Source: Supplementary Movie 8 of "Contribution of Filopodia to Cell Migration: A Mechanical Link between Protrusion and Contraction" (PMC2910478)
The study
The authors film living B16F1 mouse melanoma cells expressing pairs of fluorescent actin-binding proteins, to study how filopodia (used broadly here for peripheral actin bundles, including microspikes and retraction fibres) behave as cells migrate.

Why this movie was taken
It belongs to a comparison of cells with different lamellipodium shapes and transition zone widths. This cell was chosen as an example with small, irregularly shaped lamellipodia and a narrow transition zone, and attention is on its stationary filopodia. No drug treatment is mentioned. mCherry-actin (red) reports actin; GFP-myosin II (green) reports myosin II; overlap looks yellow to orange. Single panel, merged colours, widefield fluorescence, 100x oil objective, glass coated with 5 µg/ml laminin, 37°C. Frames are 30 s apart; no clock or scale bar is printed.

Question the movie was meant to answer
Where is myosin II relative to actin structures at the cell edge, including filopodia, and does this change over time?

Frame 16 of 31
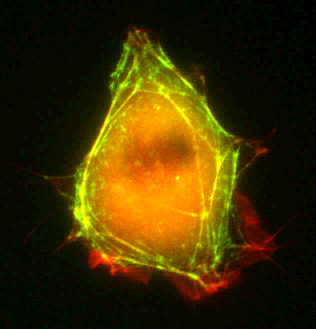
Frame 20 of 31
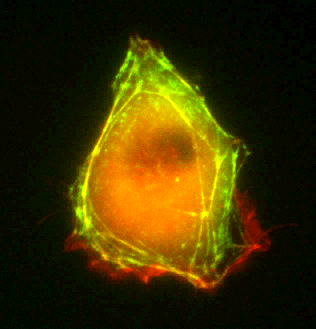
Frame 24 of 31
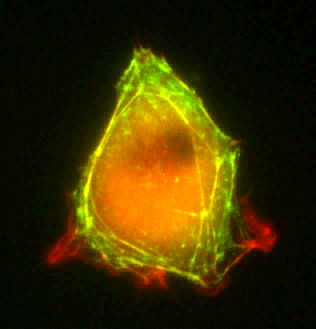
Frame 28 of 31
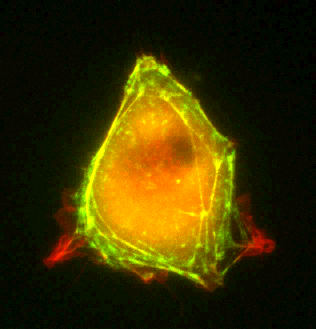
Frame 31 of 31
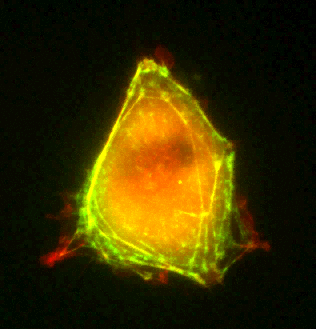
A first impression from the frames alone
A transverse myosin II collar forms across the retracting tip and closes off a small mixed actin-myosin cap. Seen: until about frame 23 the bundles at the tapered end run mostly lengthwise. From about frame 25 a curved band rich in myosin II crosses the end from one margin to the bright cluster on the other, and it sharpens through frames 26-31 as the diffuse myosin II behind it fades. Beyond it sits a small rounded mesh of both proteins, and the new actin sheet of frames 29-31 starts at one end of the band. Inference: condensing cortical myosin may build a new concave edge cable across a failing protrusion, turning a pointed corner into a blunt margin. The notes describe only marginal bundles and an edge cluster. An older arc revealed by fading haze is the main alternative.

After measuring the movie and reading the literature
Myosin band forms across one retracting cell tip
In one melanoma cell, as a pointed corner shrinks back, a band of the motor protein myosin strengthens across its neck over about four minutes behind a small dense actin cap, resembling the contractile arcs already known from retracting cell edges.

This is one event, at one of three retracting ends of one cell, and it was not found at two retracting ends in Movies 4 and 6. Whether the band is contractile, anchored or causal could not be tested.

The first reader's observation holds. As the upper corner withdraws, a transverse myosin II maximum behind the tip is weak at frames 23-24 (prominence 12), then climbs to 102 at frame 31, moving with the tip. All nine strip positions and tilts show the rise, and a ridge search gives a stronger, more continuous line while a body control shows no trend. It is not focus: another fine arc nearby does not sharpen.

Two findings limit it. First, much of the contrast comes from fading haze behind the band, which falls from 199 to 110. A cable at the cell's left margin shows how misleading this can be: its prominence rises similarly while its brightness falls. The tip band differs, because its own level rises from 144 to about 200. Second, it is not wholly new: right-hand strips already show a line before frame 24, the right cluster is older, and a weak line crossed the neck at frames 9-13.

The cap beyond the band is the compacted tip. Its area halves by frame 24 and its mean actin rises. Myosin shows a ridge, actin mainly a step. That favours a myosin-rich bundle over a fold or passive pile-up, but single-plane images cannot decide.

The proposed meaning goes too far. The band is inside the cell, straight or slightly convex rather than a concave edge; the cap persists, so nothing is closed off; and its ends do not clearly draw together after it forms. The new sheet starts beside the right cluster, where a small spike already stood.

The source paper does not report it. Movie 8 is used for myosin on stationary filopodia, and arcs are described as coming from merging lateral filopodia; Fig. 2 shows retraction with actin only. The nearest paper I opened states that transverse arcs form by myosin-promoted condensation of lamellipodial actin during retraction. What is left is a narrow-tip setting for that process. I put the arc-like bundle at about 55%, pile-up at 22%, a fold at 12%. Interest is low; an adhesion marker with TIRF or stacks would be the deciding test.

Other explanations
1. Passive pile-up of the shortening tip against the neck, about 22%. For: cap area halves by f24 as mean actin rises; retraction slows to a stop against the neck. Against: myosin forms a line with lower values on both sides, not a uniformly denser cap. Untested directly.
2. Fold or thickness step at the cap base, about 12%. For: both channels fall sharply behind the band, and green/red at the band is only modestly above the cap (f31: 198/194 against 153/178). Against: green is a ridge, red mainly a step. Untested without stacks.
3. Older arc or oblique line revealed by fading haze, about 8%. For: haze fades; the left cable shows how that looks; earlier traces exist. Against: here the absolute level rises 144 to about 200, whereas the left cable's fell.
4. Focus or exposure, about 3%: controls above.

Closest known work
Nearest: PMC7877910 (opened). States that transverse arcs form by myosin II-promoted condensation of lamellipodial actin during retraction, citing Burnette et al. 2011 (not opened). Same: transverse actomyosin bundle appearing during retraction. Left as new: only the setting, the neck of a narrow tip with a retained dense cap, in one event.
PMC3396643 (opened): myosin II accumulates in concave arcs at the lamellipodial base after blebbistatin washout; drug recovery, not retraction.
PMC11378911 (opened): myosin II accumulates late in Rho-driven retractions of endothelial cells; no bundle in the passages read.
PMC3718327 (opened): review of arc assembly from lamellipodial bundles.
PMC2910478: source paper, opened.

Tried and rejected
- Constant-intensity band before frame 24: rejected.
- Focus effect: rejected by the inner-arc control.
- Wholly new band: not accepted; right-offset strips show an earlier line.
- Same structure as the f9-13 line: undecided; not followed continuously through f14-22.
- Sheet caused by the band: not accepted; a spike there precedes it.
- Constricting collar: no clear shortening after f25.
- Prominence as sole evidence: rejected after the left cable gave a similar rise while dimming.
- Whole-cap integration at f29-31: unreliable, the mask catches part of the new sheet.

